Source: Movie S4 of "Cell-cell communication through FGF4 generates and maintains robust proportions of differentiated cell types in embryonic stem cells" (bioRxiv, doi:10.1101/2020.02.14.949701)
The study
The authors use mouse embryonic stem cells carrying a doxycycline-inducible GATA4-mCherry transgene. A transient pulse starts differentiation into epiblast-like and primitive endoderm-like (PrE-like) cells, and they test what FGF4/ERK signalling does in the population.

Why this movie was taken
Cells were given a 6 h doxycycline pulse, and 16 h after its end those positive for a Gata6 reporter (a proxy for PrE-like cells) were isolated by flow sorting and reseeded. Here they are in N2B27 medium with 1 µM PD0325901, a MEK inhibitor that blocks ERK signalling; companion movies use other media or unsorted colonies. The reporter is short-lived nuclear Venus (VNP) expressed from the Gata6 locus; H2B-Cerulean constitutively marks all nuclei. Colours are not stated for the movie; probably magenta is VNP and cyan is H2B-Cerulean. Single panel, live widefield imaging, 40x, one frame every 10 min; clock (h:min) runs 00:00 to 09:50. Imaging began within 2 h after sorting. No scale bar visible.

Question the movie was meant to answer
How does Gata6 reporter level in individual sorted cells behave over time when MEK is inhibited?

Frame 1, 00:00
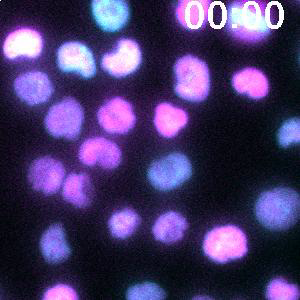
These are mouse ES cells caught soon after a fate decision. A doxycycline pulse of GATA4 pushed them toward primitive endoderm by activating endogenous genes such as Gata6, and sorting kept the Gata6-reporter-positive cells. In embryos and ES cells, GATA factors and the epiblast factor NANOG oppose each other, while FGF4, released mainly by epiblast-like cells, signals through FGF receptors, MEK and ERK to favour the GATA side. Here the GATA4 transgene is no longer being induced and PD0325901 blocks MEK, so the test is whether the Gata6 programme can sustain itself without ERK. Because VNP is short-lived, its nuclear level should follow recent Gata6 locus activity with a lag of probably a few hours, whereas H2B-Cerulean marks every nucleus.

At this first time point most cells still carry clear VNP, assuming the likely channel assignment, but unevenly: some nuclei are dominated by VNP, many are intermediate, and a few show mostly H2B-Cerulean. That spread could reflect a broad sorting gate, or reporter already falling in some cells since sorting and inhibitor exposure; one frame cannot separate these. The nuclei are mostly spaced apart, as expected for recently reseeded cells, and several are indented or kidney-shaped, perhaps because the cells are still attaching and spreading.

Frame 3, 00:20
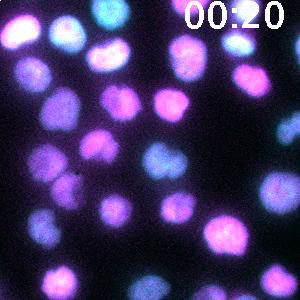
One cell next to the clock probably divides in this interval. At 00:00 its bright H2B-Cerulean core sits in a diffuse VNP halo, as expected once the nuclear envelope breaks down and VNP spills into the cytoplasm. By 00:10 two compact H2B-rich bodies have separated, and by 00:20 the lower one is paler, perhaps as VNP is re-imported. The clock partly hides the pair, so this is likely rather than certain. If correct, a sorted cell can complete mitosis soon after MEK inhibition, though it may have been committed to divide already.

The other cells largely keep their individual balance of VNP to H2B-Cerulean, so no population-wide Gata6 reporter decline is resolvable yet; existing VNP would buffer even a prompt drop in transcription. Nuclei reshape within minutes: one indented nucleus rounds up while an H2B-dominated one becomes deeply notched without condensing. This suggests changing cytoskeletal forces as cells spread or move, although the shared displacement is probably partly stage drift.

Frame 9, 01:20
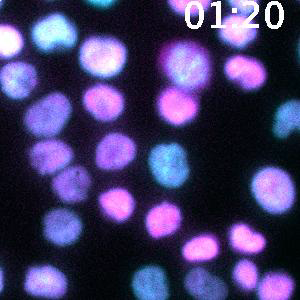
Sorted cells keep dividing under MEK inhibition, and one strongly VNP-positive cell passes its reporter to both daughters. Its nucleus is intact at 00:20. By 00:30 its chromatin has condensed and VNP has spread through the cell, as expected when the nuclear envelope breaks down. The chromosomes are splitting at 00:40 and are well apart by 00:50. VNP then concentrates in two compact daughter nuclei by 01:10, probably by re-import rather than new Gata6 transcription. At 01:20 an upper cell shows VNP around an H2B-rich core, so it is probably entering mitosis; its apparent nuclear loss is not Gata6 shutdown. The lower nucleus beside the clock has also regained VNP, supporting the earlier division.

Reporter trends diverge in interphase. Most nuclei already lose a little VNP relative to H2B-Cerulean, including the H2B-dominated cell and the mixed nucleus to its left. The two small lower-central nuclei instead gain steadily, by roughly 30–40% while their H2B-Cerulean rises less, so they were probably still accumulating reporter made or maturing from earlier Gata6 activity. There is no uniform early collapse, but a slow decline has begun.

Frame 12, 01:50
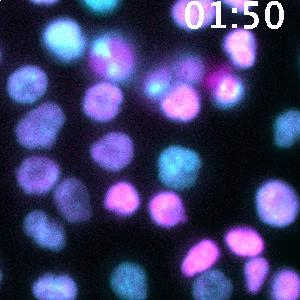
Division and probable cell death now both shape this population while Gata6 output drifts apart between cells. The upper cell suspected of entering mitosis did: its chromosomes form a metaphase plate by 01:30, the plate turns by about a quarter by 01:40, and chromatin is separating at 01:50, although only one H2B mass is sharp. Its strongly VNP-positive right-hand neighbour probably dies instead. That nucleus shrinks and brightens, breaks into clumps without a plate, and spills VNP to one side, consistent with apoptosis, perhaps from sorting stress or weakened survival signalling. An upper-left cell goes from an intact nucleus to two compact H2B bodies in diffuse VNP within 10 minutes; abrupt fragmentation or a very fast division are both possible.

Among interphase cells, VNP falls relative to H2B-Cerulean in the nucleus below that cell, suggesting weakening Gata6 activity. The dim, elongating nucleus at left loses both signals, so flattening or focus contributes. The two central VNP-rich nuclei stay high, so decline is not synchronous.

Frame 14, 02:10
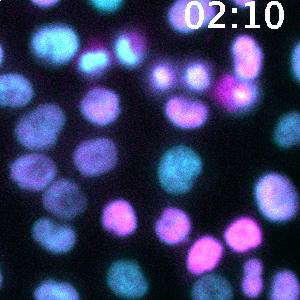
Both mitotic cells complete chromosome separation, so the cell cycle still runs at least two hours after reseeding in the MEK inhibitor. The upper-left cell is dividing, not fragmenting. Its two H2B bodies at 01:50 were probably unaligned chromosomes, because they give way to an irregular central mass at 02:00 and two bar-shaped sets well apart at 02:10. VNP still lies beside these sets, so the daughters have not yet re-imported much of it. Its neighbour is further along: both daughters already hold VNP over their chromatin at 02:00 and more sharply at 02:10, a recovery probably due to import of inherited protein.

The suspected dying cell keeps its compact chromatin core and displaced VNP without forming daughters, which strengthens the case for apoptosis.

Among interphase cells, VNP weakens relative to H2B-Cerulean in the nucleus below the new daughters and in the right-hand central nucleus, perhaps reflecting reduced Gata6 output. The lower-right pair stays strongly VNP-positive, so decline remains asynchronous.

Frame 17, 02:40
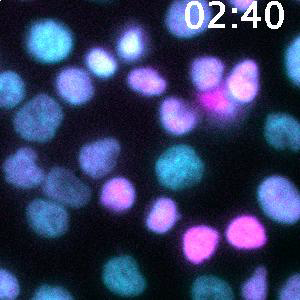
Interphase cells across the field are now losing Gata6 output gradually. The cell in the gap below the new daughters and the group to its left shift step by step from mixed signal toward H2B-Cerulean. Because H2B persists, this fits falling VNP, probably through reduced transcription and reporter turnover, better than focus loss alone. The right-hand lower-central nucleus joins them: as it narrows its H2B-Cerulean brightens but its VNP does not, so its VNP share drops by about a fifth and the decline suspected earlier continues. The lower-right pair remains strongly VNP-positive, but its VNP is at the top of the display range, so a modest loss there would be hidden.

Both sets of daughters reassemble nuclei. VNP moves from beside the upper-left chromosome sets onto them by 02:40, while the further-advanced pair's nuclei enlarge as chromatin decondenses, one rounding and the other elongating. The dying cell's chromatin breaks into small bright bodies at 02:20–02:30, then only blurred VNP remains, supporting apoptosis with the remnant perhaps lifting out of focus.

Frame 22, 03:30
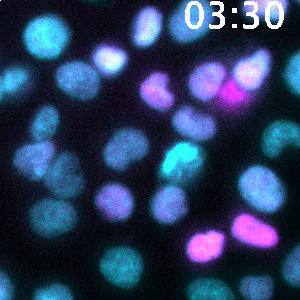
Falling Gata6 output now reaches cells that had been VNP-rich, while low-reporter cells keep dividing. The two small lower-central nuclei shift over 50 minutes from strong VNP toward an even mix with H2B-Cerulean, and the notched nucleus below the right-hand group, already falling before this, continues. None of them divides, so interphase turnover outpacing VNP synthesis is the likelier cause, consistent with the Gata6 programme weakening under MEK inhibition. The lower-right pair remains bright while changing shape, though much of its VNP still exceeds the display range, so stability cannot be claimed.

The dim cell at left enters mitosis. Its chromatin is in clumps at 02:50 and separate masses lie well apart at 03:10, with two small, VNP-poor daughters following. The central H2B-dominated cell has ragged condensed chromosomes at 03:10, then a bent dense mass, but no anaphase yet. Low reporter is therefore compatible with proliferation.

VNP persists in the dying cell's remnant without clear chromatin, perhaps because proteasomal degradation has stopped; there, VNP does not report Gata6 activity.

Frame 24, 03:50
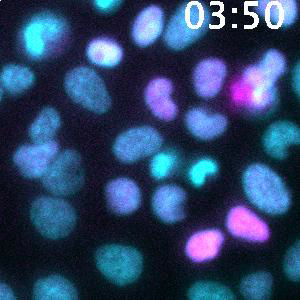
Cells with little Gata6 reporter keep cycling under MEK inhibition. The central H2B-dominated cell goes from a bent chromosome mass at 03:30 to two dense, well-separated sets at 03:40, so anaphase took less than 10 minutes. By 03:50 one set is curved and both remain condensed and VNP-poor, giving no sign of a hidden reporter pool to re-import. The large upper-left cell keeps a round, intact nucleus until 03:40, then shows a dense H2B mass to one side with faint VNP at the cell edge, probably chromosome condensation with nuclear envelope breakdown.

In interphase, the notched nucleus and the two lower-central nuclei drift slightly further toward H2B-Cerulean, consistent with continuing VNP turnover. The lower-right pair also begins to slip: its VNP falls by about 5% and less of each nucleus exceeds the display range, so its true loss is probably larger.

Beside the VNP-rich dead remnant, compact H2B-bright bodies appear against the neighbouring nucleus. These are probably apoptotic chromatin returning to focus, perhaps being engulfed, though damage to the neighbour cannot be excluded.

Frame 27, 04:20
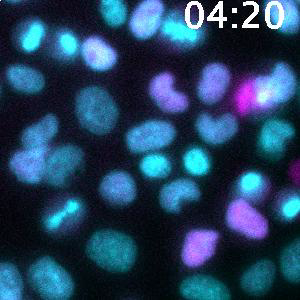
The lower-right pair, the last strongly VNP-positive interphase cells, now clearly lose reporter too. Over 30 minutes their VNP drops by about a third in both nuclei without division. Turnover therefore outpaces VNP synthesis there. Their VNP exceeded the display range before this, so the earlier plateau partly hides a decline already under way; they held more reporter, but need not have had a more stable Gata6 programme.

Proliferation continues alongside this decline. The upper-left cell forms a metaphase plate by 04:00 and splits it by 04:10, confirming mitosis. The large oval cell above the pair goes from intact nucleus to condensed chromosomes in 10 minutes, aligns them by 04:10, and has two separated sets by 04:20, with weak VNP around them. Two more cells, one beside the clock and one at lower left, condense their chromatin by 04:20.

The central daughters round up as their nuclei re-form but stay VNP-poor, so they inherited little reporter. The dead cell's VNP and compact chromatin persist against an intact-looking neighbour, making damage to that neighbour less likely.

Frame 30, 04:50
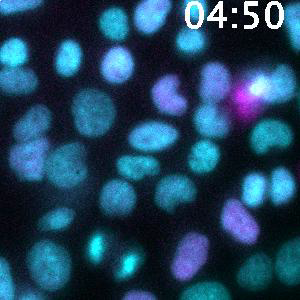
Gata6 output keeps declining in the last VNP-rich interphase cells while the cell cycle runs on. The lower-right pair shifts further toward H2B-Cerulean without dividing, so dilution by mitosis is not needed to explain the loss. The dead cell's remnant stays strongly VNP-positive throughout, which argues against photobleaching as the main cause and favours turnover exceeding synthesis in living cells, although display saturation could hide modest bleaching.

The large low-reporter cell at lower centre-left has an intact nucleus at 04:30, ragged condensed chromosomes at 04:40 and two separated sets at 04:50, so it passes from late interphase or prophase into anaphase within about 20 minutes. The lower-left and clock-side cells have probably divided too, each with one daughter clearly visible and the other out of focus or behind the clock.

Earlier daughters decondense their chromatin and enlarge. The upper-left and central pairs stay VNP-poor, while the pair above the lower-right cells regains modest nuclear VNP, probably by re-importing inherited protein.

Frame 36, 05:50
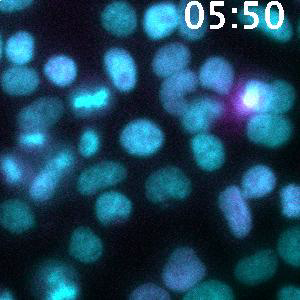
The Gata6 programme keeps weakening while a new round of mitoses sweeps the left side. The lower-right pair and the notched nucleus with its upper neighbour, among the last VNP-rich nuclei, drift to an H2B-Cerulean-leaning mix without dividing. The pair loses almost half its VNP in this hour, faster than VNP's 1.8 h half-life in ES cells (PMC3602340) and so consistent with little new synthesis. The dead remnant's VNP spreads beside its chromatin but stays as bright at its core, so it shows no comparable loss.

At left, a low-reporter cell condenses by 05:20 and forms a plate by 05:30; one compact daughter is clear by 05:50, its sister uncertain. Its more VNP-rich neighbour goes from intact nucleus at 05:20 to separated chromosome sets at 05:40, with released VNP between them. The large upper-left cell shows granular, condensing chromatin at 05:40 and a metaphase plate at 05:50; a lower-left cell is condensing too. The earlier lower-left daughters decondense and remain VNP-poor. MEK inhibition therefore has not stopped entry into mitosis nearly six hours into the recording.

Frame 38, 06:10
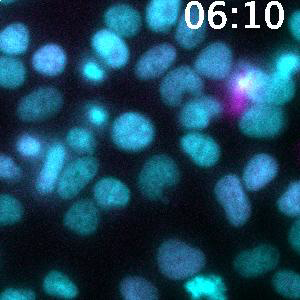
Inheritance at mitosis now shows the difference between moving existing VNP and making more. The VNP-richer left-hand cell that had separated its chromosomes leaves two daughters that round up and regain mixed nuclear signal by 06:00–06:10, probably by re-importing VNP released at envelope breakdown. The low-reporter daughter just to their right also decondenses but stays VNP-poor.

Cycling continues under MEK inhibition. The upper-left cell's plate becomes a compact disc at 06:00, probably because the spindle tilted, then resolves into two well-separated sets by 06:10 with little VNP around them. The lower-left cell forms a plate at 06:00 that is gone by 06:10, so it has probably divided, though its daughters are not clear at the field edge. The low-reporter cell at the bottom edge goes from an intact nucleus to ragged condensed chromosomes in 10 minutes.

The lower-right pair loses about a further tenth of its VNP in 20 minutes, so the decline continues there. The dead remnant still carries bright VNP beside its compact chromatin.

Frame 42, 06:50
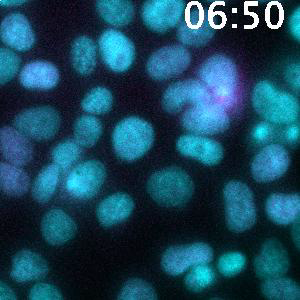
Low-reporter cells keep completing mitosis almost seven hours into the recording. The ragged chromosomes at the bottom edge form a plate by 06:20 and two separated sets by 06:30; by 06:50 the daughters are enlarging but remain VNP-poor. A second cell, right of the dead remnant, keeps an intact nucleus until 06:20, condenses by 06:30, aligns by 06:40 and reaches anaphase by 06:50. The upper-left daughters also decondense without regaining much VNP.

The left-edge daughters look relatively VNP-rich as their nuclei expand, but their VNP does not brighten; H2B-Cerulean dims by roughly a third as chromatin spreads while inherited VNP stays in the nucleus. This gives no clear sign of new Gata6 transcription. The lower-right pair keeps declining, its VNP share of signal falling by about 40% since 06:10.

The dead remnant dims and separates from its right-hand neighbour, weakening the idea that this neighbour engulfed it. It now abuts nuclei to its left, and those touching it look more VNP-rich while the notched nucleus farther away does not, so the gain is probably remnant haze rather than Gata6 reactivation.

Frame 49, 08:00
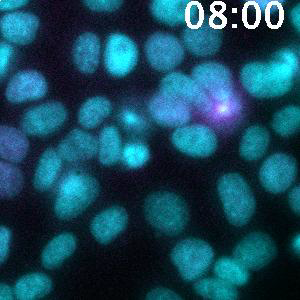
Gata6 output keeps fading in interphase cells while low-reporter cells divide, so under MEK inhibition proliferation continues as the reporter programme wanes. Over 70 minutes the nuclei at right, below the newest daughters, and the large one near the bottom edge lose a third to a half of their remaining VNP without dividing in this interval, fitting VNP turnover ahead of synthesis. Two of these are the former VNP-rich lower-right pair.

The large round central cell has an intact, VNP-poor nucleus at 07:20, a metaphase plate at 07:40 and two well-separated chromosome sets at 07:50. By 08:00 the lower daughter is rounding up and its sister is blurred. The daughters right of the dead remnant, in anaphase at 06:50, have expanded interphase-like nuclei by 08:00 without regaining noticeable VNP.

The left-edge daughters hold a steady but dim VNP level over the same period, so residual Gata6 transcription or slower turnover is possible there. The remnant brightens again, so its earlier dimming was probably focus or movement; its haze still obscures Gata6 levels in the nuclei it overlaps.

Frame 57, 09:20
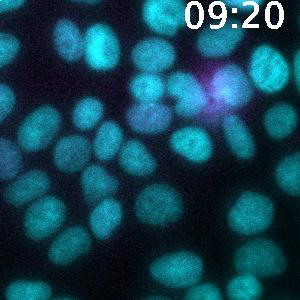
The Gata6 programme is now weak in most living cells. The former lower-right pair, at right and near the bottom edge, shift further toward H2B-Cerulean, as expected if VNP turnover still outpaces synthesis while MEK is inhibited. The decline remains asynchronous. The oval nucleus below the newest upper daughter, now clear of the dead remnant, still carries a VNP share close to what it had before the overlap, while other nuclei lost half or more. It may have slower turnover or residual Gata6 transcription; even so, its VNP fades over this interval.

The central cell's division resolves into two VNP-poor daughters. The lower decondenses and enlarges by 08:30, while its sister returns to focus then and rounds up but stays smaller and brighter. I see no clear new metaphase or anaphase. A compact H2B-bright body beside the upper-right nucleus at 08:10 could be a mitotic or dying cell, and coarse chromatin in that nucleus by 09:20 could be early prophase.

The dead remnant shifts between neighbours, brightens at 08:40, then blurs by 09:20. That pattern favours movement or focus over steady VNP loss and does not establish engulfment by one cell.

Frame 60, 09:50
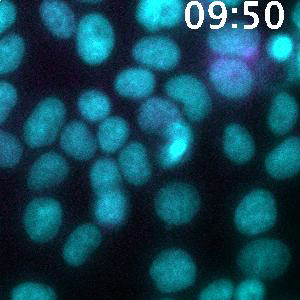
Two more low-reporter cells condense their chromatin, so mitotic entry probably continues almost ten hours into the recording under MEK inhibition. The lower-central cell has an intact nucleus at 09:30, a compact H2B mass at 09:40 and a short bright bar at 09:50, with no obvious VNP released around it. The bar is shorter than the plate in the 07:40 mitosis, so a tilted metaphase plate is likely but pyknosis is possible. The coarse chromatin noted at upper right was probably prophase: a dense mass appears there by 09:30, is lost from view at 09:40, and a compact, smooth round body lies nearby at 09:50. I see no anaphase, so division and pyknosis remain open.

The Gata6 programme shows no recovery. Nearly all living nuclei are VNP-poor, while the oval central nucleus retains a modest, falling share. The nucleus below the clock appears to gain VNP only as the dead remnant drifts against it, so that is probably haze. In the companion movie with added FGF4, equally sorted cells keep their VNP, so sorting, bleaching or fading GATA4 alone does not explain this loss. In N2B27 alone VNP also falls at first but VNP-rich cells are present again by the end, so the missing recovery is what fits a need for ERK activity most directly.

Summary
Transient GATA4 switched on endogenous Gata6 in these ES cells. This movie tests whether that programme persists when MEK inhibition stops FGF-driven ERK signalling. VNP tracks recent Gata6 locus activity with a lag (its half-life in ES cells is 1.8 h, PMC3602340), and H2B-Cerulean marks all chromatin (assuming the likely channel assignment).

At 00:00 the sorted cells carry mostly clear but uneven VNP. Over the first 90 minutes most nuclei begin a slow decline while a few still gain. The median VNP-to-H2B signal, as displayed, drops from about 1.4 at the start to 1.0 by 02:00, 0.4 by 04:00 and below 0.2 by 09:40. The lower-right pair stays bright longest, but its VNP exceeds the display range until about 03:50, so its loss probably began earlier than it appears. Undivided cells also lose VNP, so turnover outpaces synthesis.

The cell cycle continues: cells divide from the first hour to at least 07:50, and another may be in metaphase at 09:50. Mitotic cells release VNP at envelope breakdown, and some daughters regain it, probably by import. One strongly VNP-positive cell probably dies by apoptosis from about 01:30.

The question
Under MEK inhibition, Gata6 reporter falls in nearly every living cell that can be followed, over hours and with different timing, with no convincing sustained recovery. The frames at 00:00, 02:10, 04:20, 06:10 and 09:50 show this. The lower-right pair between 03:50 and 04:50 shows loss without division: VNP roughly halves within an hour.

The movie answers the descriptive question clearly, although clipped VNP, focus changes, overlap and movement limit measurement. The companions narrow the cause. With added FGF4, sorted cells keep high VNP throughout, so sorting, bleaching or fading GATA4 alone is not enough to lose it. In N2B27 alone VNP falls at a similar pace for about four to five hours, as expected if sorted cells at first lack an FGF4 source, then VNP-rich cells reappear in the field. The clearest difference under MEK inhibition is therefore the absence of that recovery, which fits a need for ERK activity. Each condition is one field, and cells move in and out. Low VNP alone does not show conversion to an epiblast-like identity.

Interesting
1. Related cells lose Gata6 output together. The lower-right pair, sisters from the division at 00:30–00:50, decline almost in step (VNP share differing by about 4%), and three other sister pairs differ by about 10–15%, against a typical factor of nearly two between any two cells. Shared inherited VNP, GATA4 or chromatin state could explain this, although some unrelated cells match as well. Confidence is moderate. Lineage tracking alongside GATA4-mCherry would test it.

2. The dead cell's VNP remains detectable for about eight hours, fading only late and variably, while living cells lose theirs. Protein degradation may have stopped in the corpse. The persistence is clear, the cause moderately likely. Proteasome inhibition in living cells, with translation blocked, would test whether VNP loss needs the proteasome; a caspase reporter would confirm apoptosis.

3. At its fastest, VNP in the lower-right pair halves in about 45–60 minutes, quicker than the 1.8 h half-life measured elsewhere in ES cells with translation blocked (PMC3602340). Gata6 reporter synthesis may then be close to zero, whereas the oval nucleus and left-edge daughters fade more slowly and may keep residual transcription. Display scaling could exaggerate the speed, so confidence is low to moderate. Raw intensities with a translation block, or nascent Gata6 RNA imaging, would test it.

